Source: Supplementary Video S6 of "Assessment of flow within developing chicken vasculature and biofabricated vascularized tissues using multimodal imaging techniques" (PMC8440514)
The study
The authors grow chick embryos without their shell in a transparent PDMS artificial eggshell, open at the top, and use several optical methods to map the blood vessels and blood flow during development.

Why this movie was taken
It is the plain white-light colour imaging part of the work, showing the whole embryo and its surrounding vascular network from above. Embryos are untreated and there is no fluorescent marker or dye; colours are natural, and vessels appear red against the yellow-orange egg contents. Four panels, left to right, are labelled embryo development day (EDD) 4, 5, 6 and 10. They play side by side under one clock, printed from 0.00 to 9.10 s. Each panel has its own 5 mm scale bar, and magnification differs between panels. In the EDD 10 panel the round culture vessel is in view. The paper's related figure uses one sample, but whether all four panels are the same embryo is not stated for the movie.

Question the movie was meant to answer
What movement, of the embryo or with the heartbeat, can be seen over a few seconds at each age, and how does the vessel network look at each age?

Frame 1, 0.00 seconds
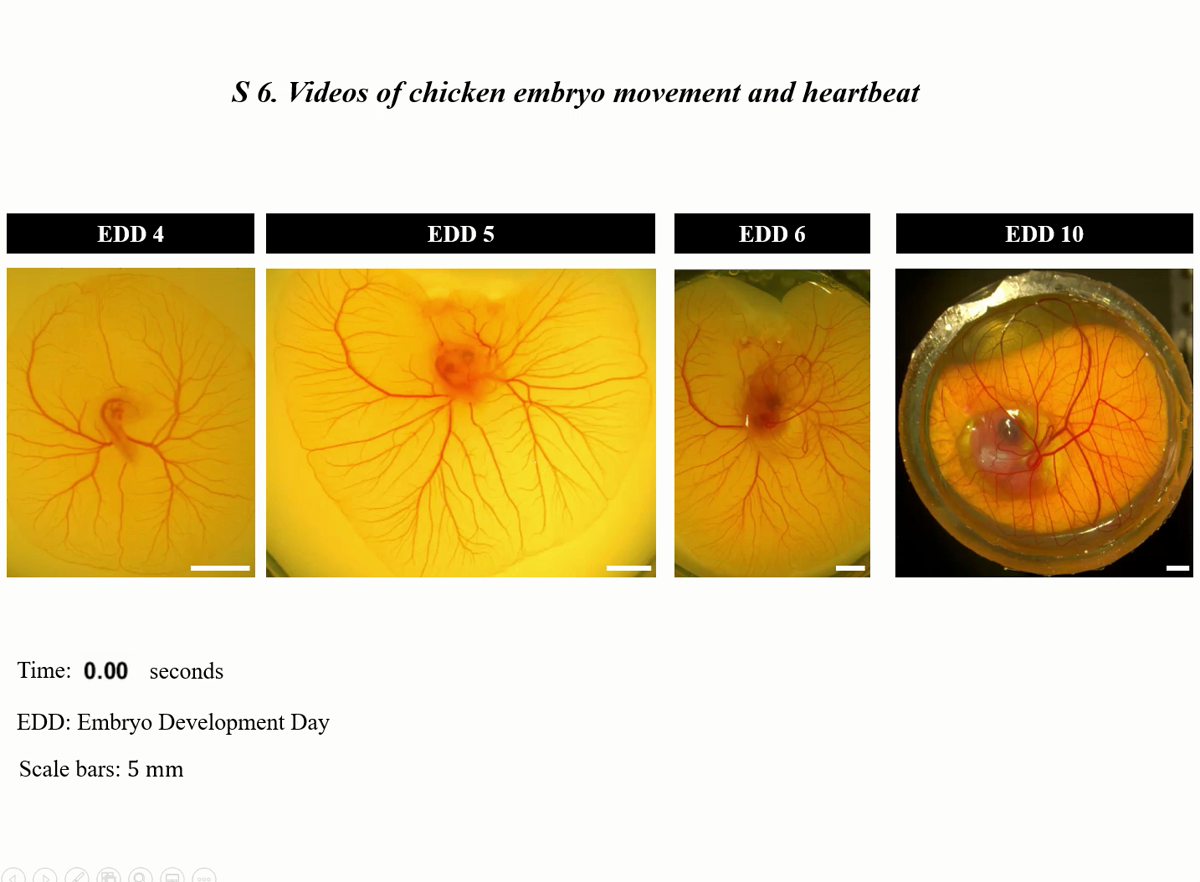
The chick embryo lies on the yolk as the hub of a circulation that extends far beyond its body. Its heart drives blood through vitelline arteries into the capillary bed of the yolk sac, and veins return it with absorbed nutrients and, early on, oxygen. From other work, the allantois joins the chorion from about day 5 to 6, and this chorioallantoic membrane takes over gas exchange. Haemoglobin in the red cells provides the contrast, so the vessels show without dye. The movie asks whether heartbeat, body movements or contractions of the surrounding amnion become visible over seconds.

At EDD 4 the embryo is a small curved body, with vitelline trunks leaving both flanks and branching toward a rounded vascular border, probably the sinus terminalis. At EDD 5 the network already spans about 40 mm, with long tapering branches. At EDD 6 a denser, blood-rich tangle surrounds the embryo, possibly the early allantois overlying yolk sac vessels. By EDD 10 the embryo has a large dark, pigmented eye and a bulky pink body, and thick trunks fan out from beside it, probably both allantoic and vitelline. This single frame cannot reveal beating or movement, so it sets the resting positions for comparison.

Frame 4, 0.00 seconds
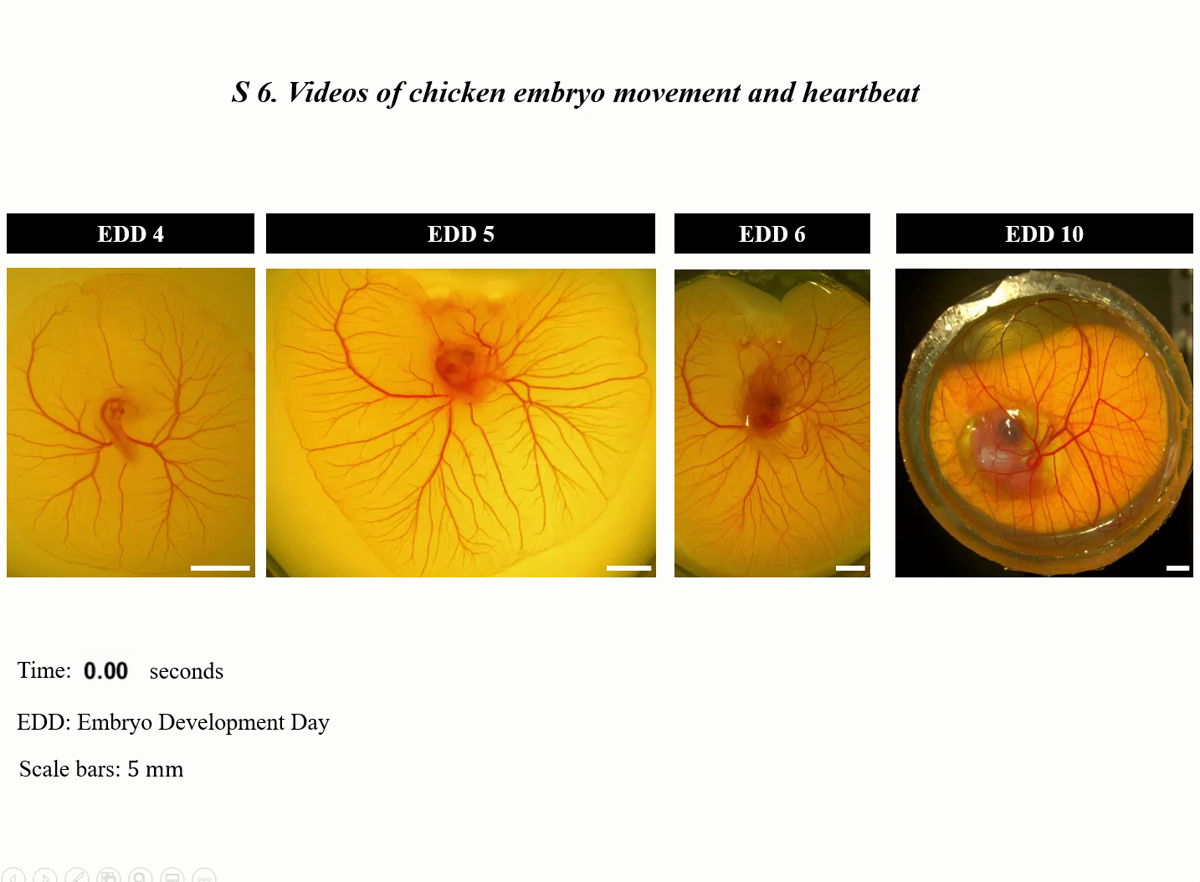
None of the four embryos has visibly shifted, and their vessels keep the same paths and calibre. At EDD 4, however, a rounded, blood-filled chamber now stands out inside the curve of the body, between the bent head and the trunk, where only a faint spot was visible before. Its place fits a chamber of the looped heart, swollen with blood. The EDD 4, 5 and 6 panels also darken and sharpen all at once, so their clips have probably just started, and this one change cannot be counted as a beat. The clock still reads 0.00 seconds. In other work, hearts at about day 4 beat roughly 2.3 times per second in the egg (PMC1480523), so even a short stretch of running video should take in several cycles.

At EDD 5, the blood-red patch inside the curved body is probably the heart and the round, greyer patch beside it the eye. Rhythmic change in the red patch would support this, whereas slower shifts of the whole body would suggest muscle activity or amnion contraction.

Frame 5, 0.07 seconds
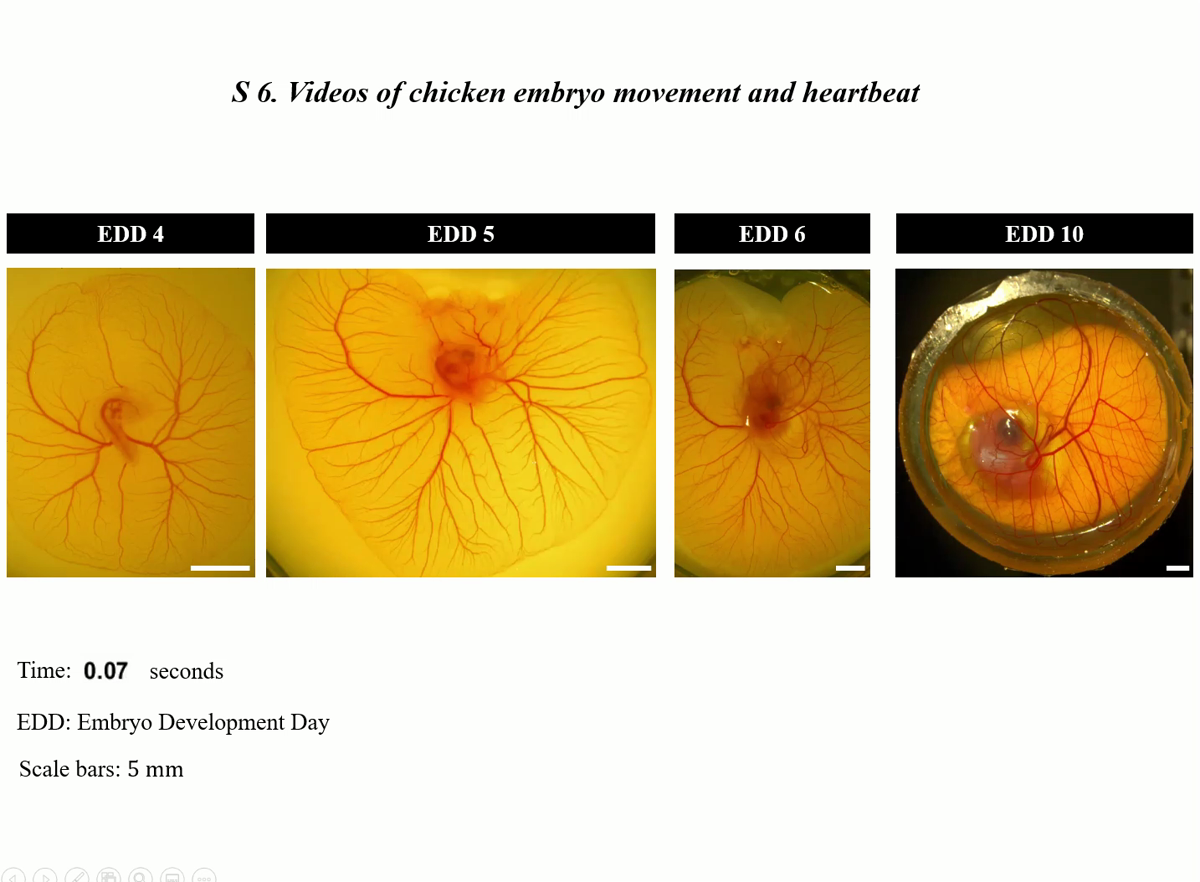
The EDD 4 heart appears to empty one of its chambers over this first 0.07 seconds. The rounded, blood-filled chamber that stood out inside the curve of the body, on the side toward the head, pales until it is barely distinguishable, while the neighbouring blood-rich arches and trunk vessels keep their darkness. A change confined to the heart region, with the rest of the panel steady, fits contraction driving blood out of the chamber, probably the end of one beat. One step cannot give a rate.

The EDD 5 and EDD 6 embryos hold their positions, and any change in their blood-rich patches is too small to read from one step. At EDD 10 the eye, the body and the thick vessels beside them stay where they were relative to the yolk, so no muscle twitch or amnion contraction has yet carried the embryo along. The vessel trunks keep their width at every age. That does not mean blood has stopped: red cells are far too small to resolve here, and pressure pulses probably widen these vessels too little to see.

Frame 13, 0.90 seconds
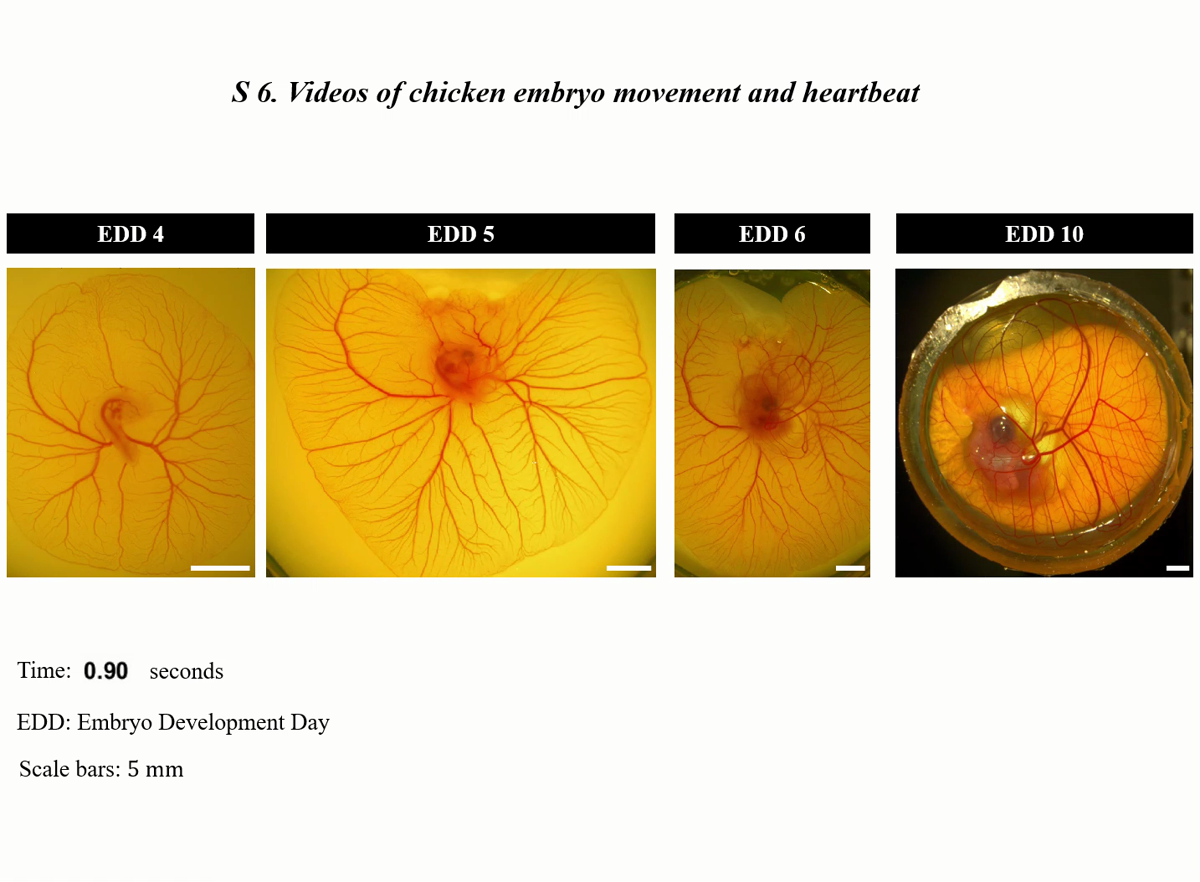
The EDD 4 heart beats here. Blood first darkens the chamber lying toward the trunk at about 0.4 s, then the neighbouring chamber toward the head at about 0.57 s, and both are pale again by 0.77 s. Blood probably passes from one heart chamber to the next as each contracts in turn. At EDD 5 the red patch inside the body also lightens and darkens, consistent with a beating heart, while the body itself does not shift.

The EDD 10 embryo is now moving inside its amniotic sac. Its eye slides about 1.2 mm away from the large vessels and somewhat less toward the head end of the sac. The clear zone on the body's far side narrows while pale spaces open beside the head and among the vessel trunks, probably as amniotic fluid is displaced. The nearest trunks are drawn out but their outer branches stay in place, so the embryo moves on its vascular tether. The shift builds over most of a second. In other work, the nerve-free smooth muscle of the amnion rocks the embryo at this age, which would fit, but the embryo's own muscles could contribute.

At EDD 6 the eye moves about 0.8 mm away from the vessel tangle, so the whole embryo is shifting or rolling, and the loss of the membrane glint fits that tilt.

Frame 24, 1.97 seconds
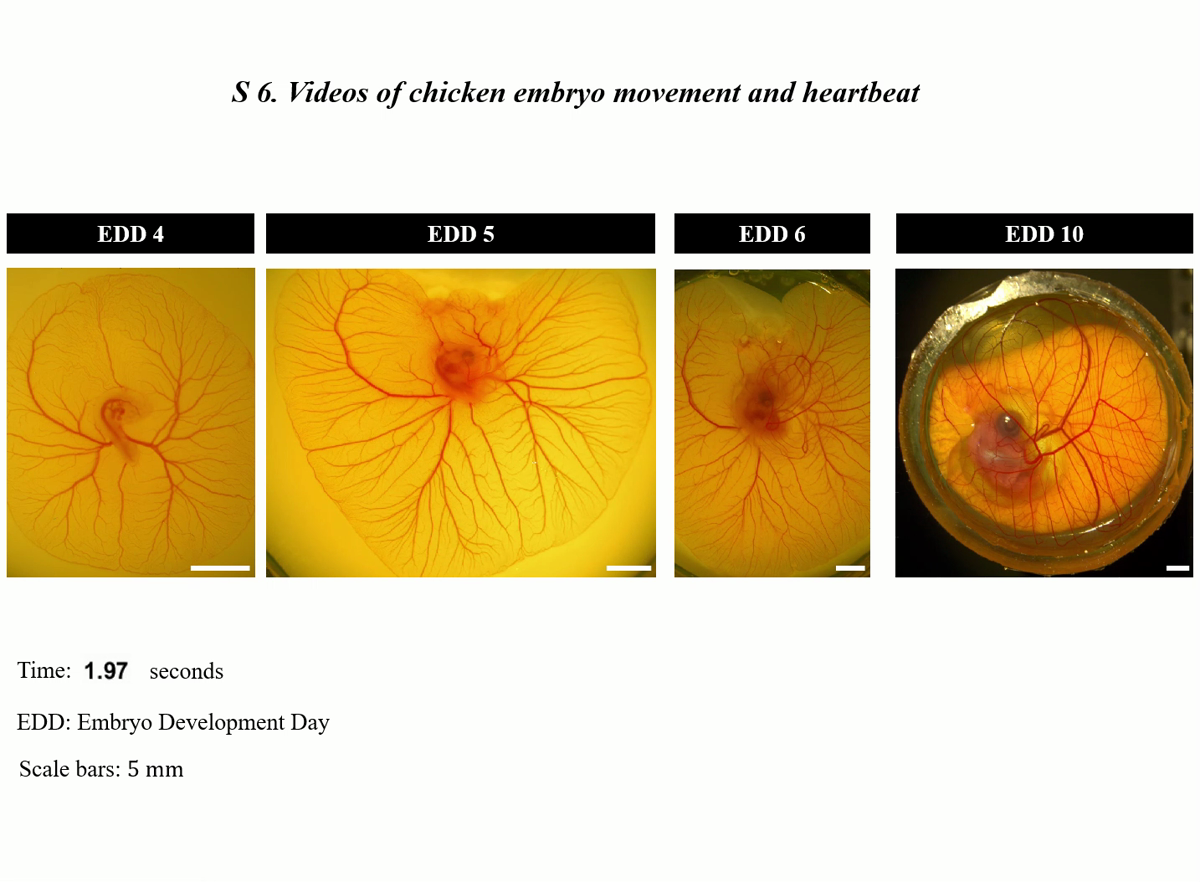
The EDD 10 embryo swings back toward its large vessels, so the earlier slide was the outward half of a rocking movement. It stays displaced at first. The clear zone on the body's far side then reopens around the middle of the interval, and from about 1.6 s the eye comes back by roughly a millimetre. It does not regain its starting place, because the head also drifts about a millimetre toward the head end of the sac. The pale pocket on the vessel side narrows and the stretched trunks slacken into bends, probably as amniotic fluid moves back around the body. A reversal taking about a second is too slow for a heartbeat. It fits amnion contraction and relaxation, although the embryo's own muscles could contribute; tether recoil could help only until the vessels slacken.

At EDD 6 the embryo keeps rolling: its dark eye moves about 0.7 mm farther from the vessel tangle until about 1.5 s, then about a millimetre toward the notch in the vascular area. The red patch beside it, probably the heart, comes into clearer view, while the outer yolk sac vessels stay put.

The EDD 4 heart fills again near 1.3 and 2.0 s, and the EDD 5 heart near 1.1 and 1.6 s, with no body shift at either age.

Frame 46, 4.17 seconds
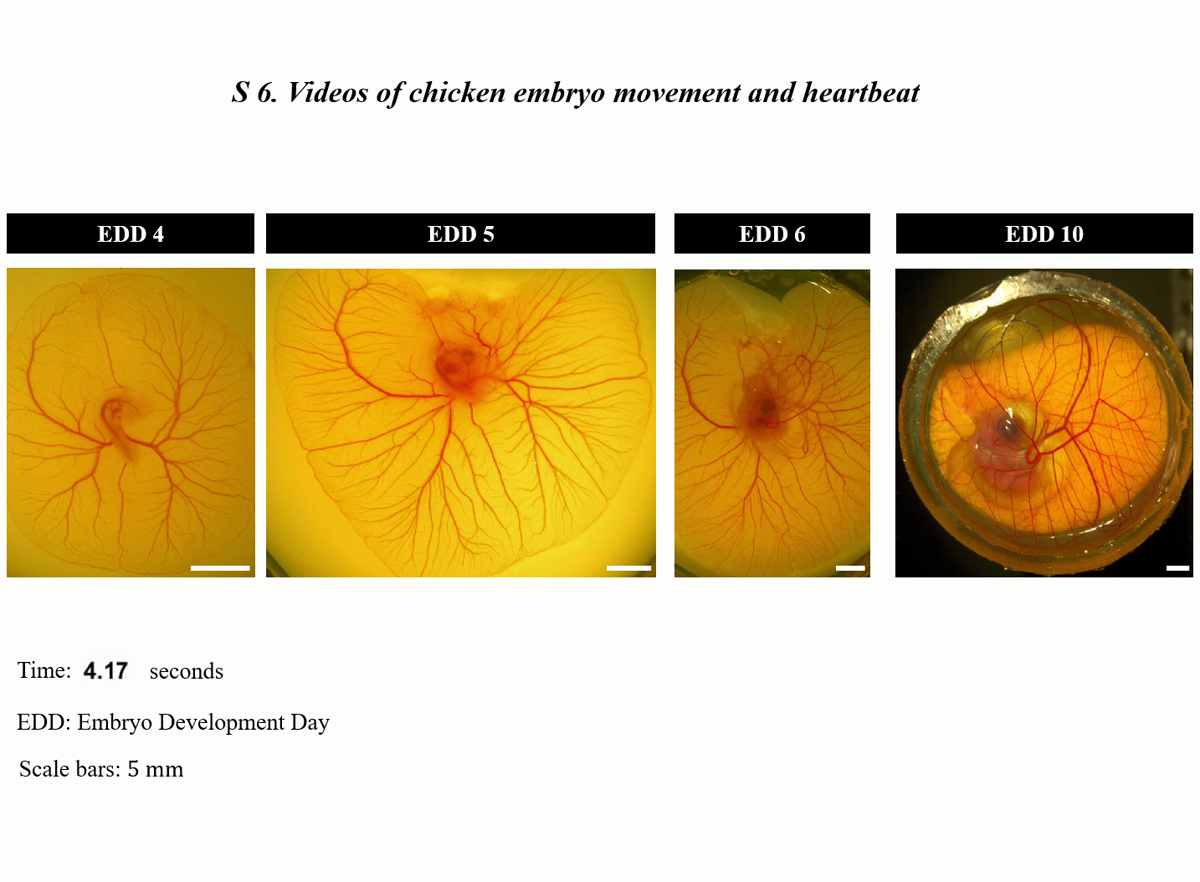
The EDD 10 embryo goes through a second, differently shaped excursion. Its eye first keeps drifting about a millimetre toward the large vessels, until about 2.6 s, and stays near the head end of the sac. From about 2.5 s a clear space opens between the head and the vessels and a smaller pocket opens among the trunks, while the far-side zone narrows by about 3.1 s. From about 3.6 s the eye then drops back roughly 2 mm along the body and a millimetre away from the vessels, the space beside the head closes, and the far-side zone is broad by 4.17 s. The head therefore follows a looping path while fluid moves around it. This recurrence, roughly two seconds after the first, suits repeated amnion contraction, though embryonic muscle could also contribute. The outer vessels stay anchored.

At EDD 6 the whole embryo rolls: the eye and the red heart patch travel together about 1.7 mm away from the notch in the vascular area, mostly between 3.4 and 4.2 s. The heart patch also flickers faintly, about three times per second, so it is probably beating while the slower roll carries it.

The EDD 4 heart beats regularly, about 1.5 times per second, and the EDD 5 heart about twice per second.

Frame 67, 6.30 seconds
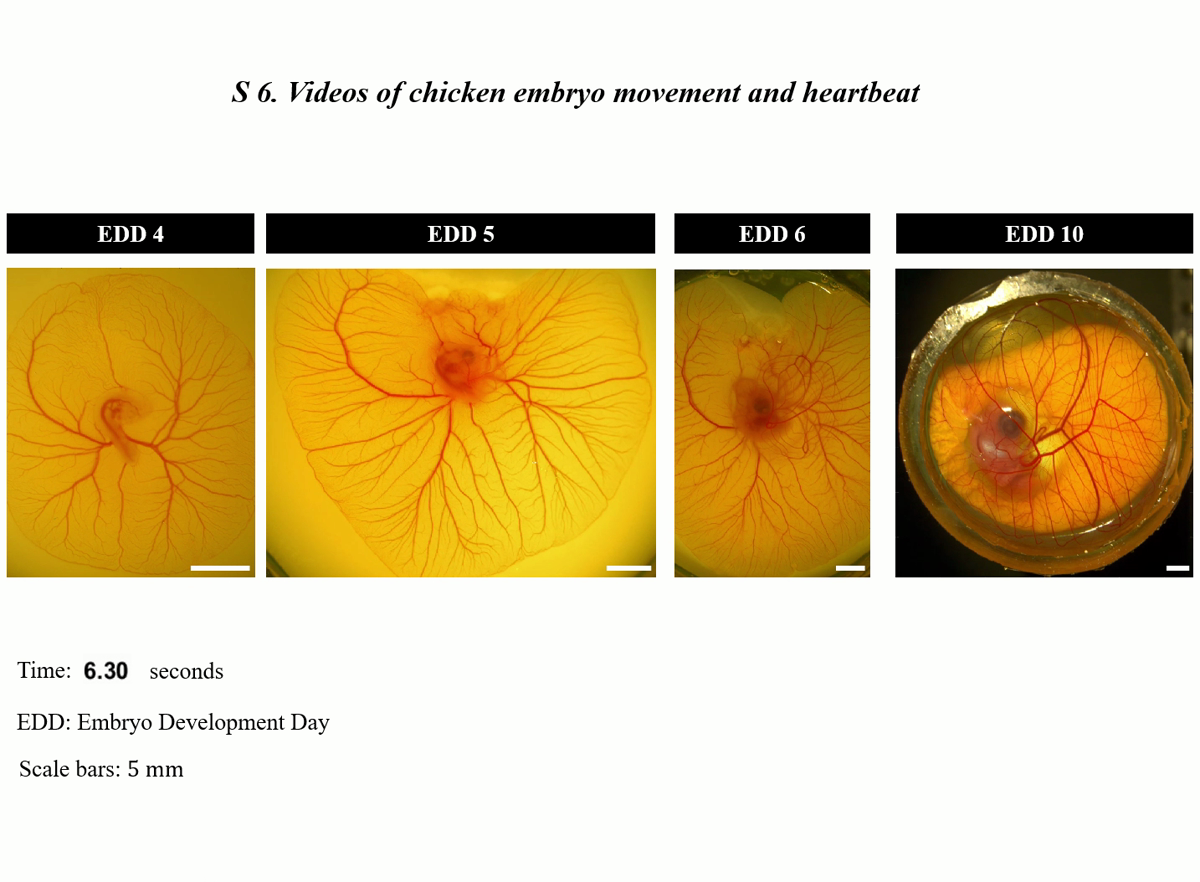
The EDD 10 embryo begins a third rocking excursion and is still displaced at 6.30 s. The body lies fairly still at first, but the eye slides about a millimetre or more toward the large vessels between 4.6 and 5.2 s as the pale crescent at the head end widens. From about 5.4 s a pale pocket opens between the body and the large vessels, and by 6.1 s the head has moved another millimetre into the crescent, which closes. The clear zone on the far side narrows until little remains by 6.30 s, while the trunks near the body stay angled around the pocket and their outer branches hold position. Amniotic fluid is probably being pushed around the body from one side to the other. The head and the trunk spaces change at different times, which favours a roll or deformation over a simple slide. The recurrence is consistent with rhythmic amnion contraction, although embryonic muscle remains possible.

At EDD 6 the eye moves about a millimetre farther from the vessel tangle and the red heart patch spreads into view beside it, while the outer yolk sac vessels stay put, consistent with another slow body roll.

The EDD 4 and EDD 5 hearts keep beating, about 1.5 and 2 times per second, without any shift of the body.

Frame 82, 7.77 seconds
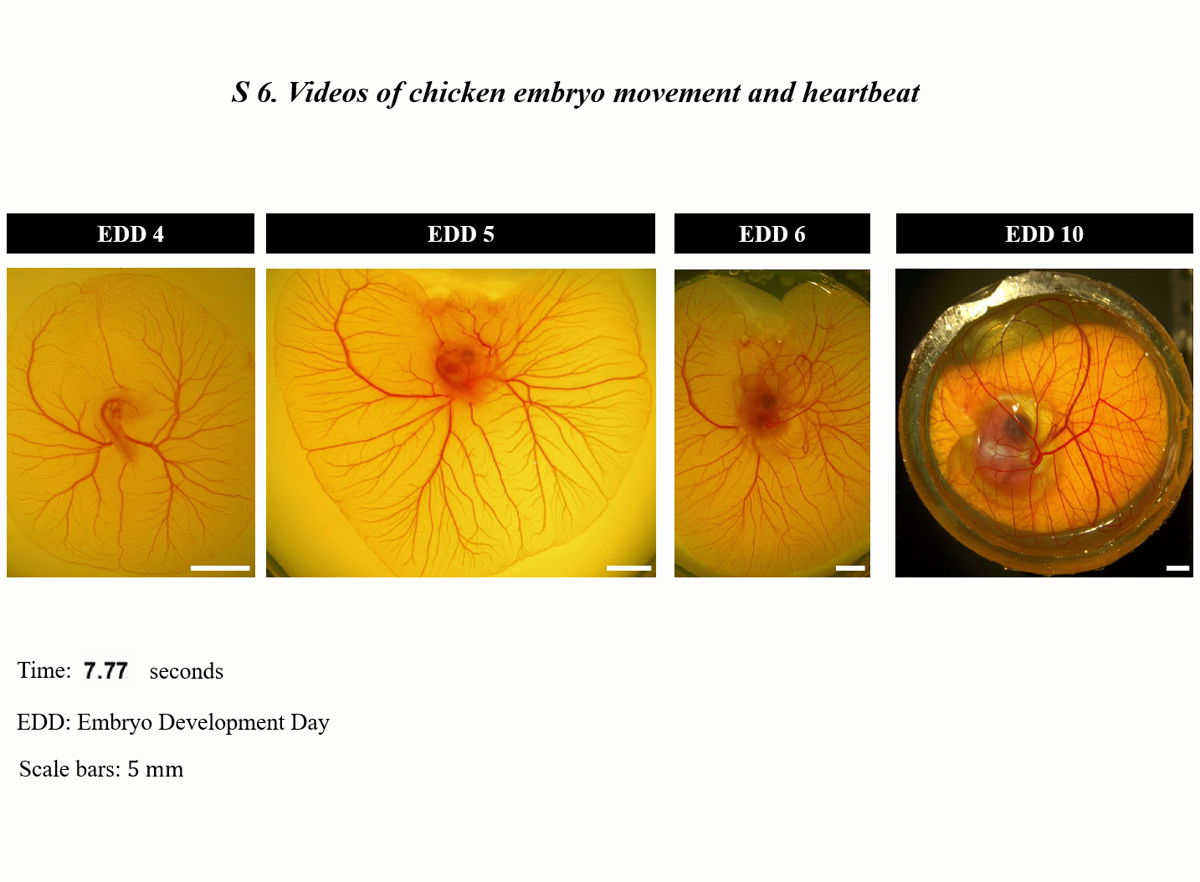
The EDD 10 embryo completes its third rocking excursion. It stays displaced until about 6.6 s. The clear zone on the body's far side then reopens by about 7.1 s and bulges broadly by 7.5 s, while the pale pocket beside the large vessels shrinks and the trunks close back against the body. A separate clear space widens between the head and the vessels over the same period. Amniotic fluid is probably returning to both the far side and the head as the amnion relaxes or contracts elsewhere. The eye moves steadily toward the vessels, by about a millimetre, and from about 7.4 s also back toward the trunk. The outer vessels stay anchored.

The return swings began near 1.6, 3.7 and 6.6 s, so the rocking recurs every two to three seconds but unevenly. That is far slower than the heartbeats at the younger ages and fits amnion contractions, perhaps with added embryonic movement.

At EDD 6 the eye swings about 1.1 mm toward the vessel tangle and nearly as far toward the notch in the vascular area, with the red heart patch moving alongside it, so this is another roll of the whole embryo.

The EDD 4 and EDD 5 hearts beat on at the same rates, and the bodies stay in place.

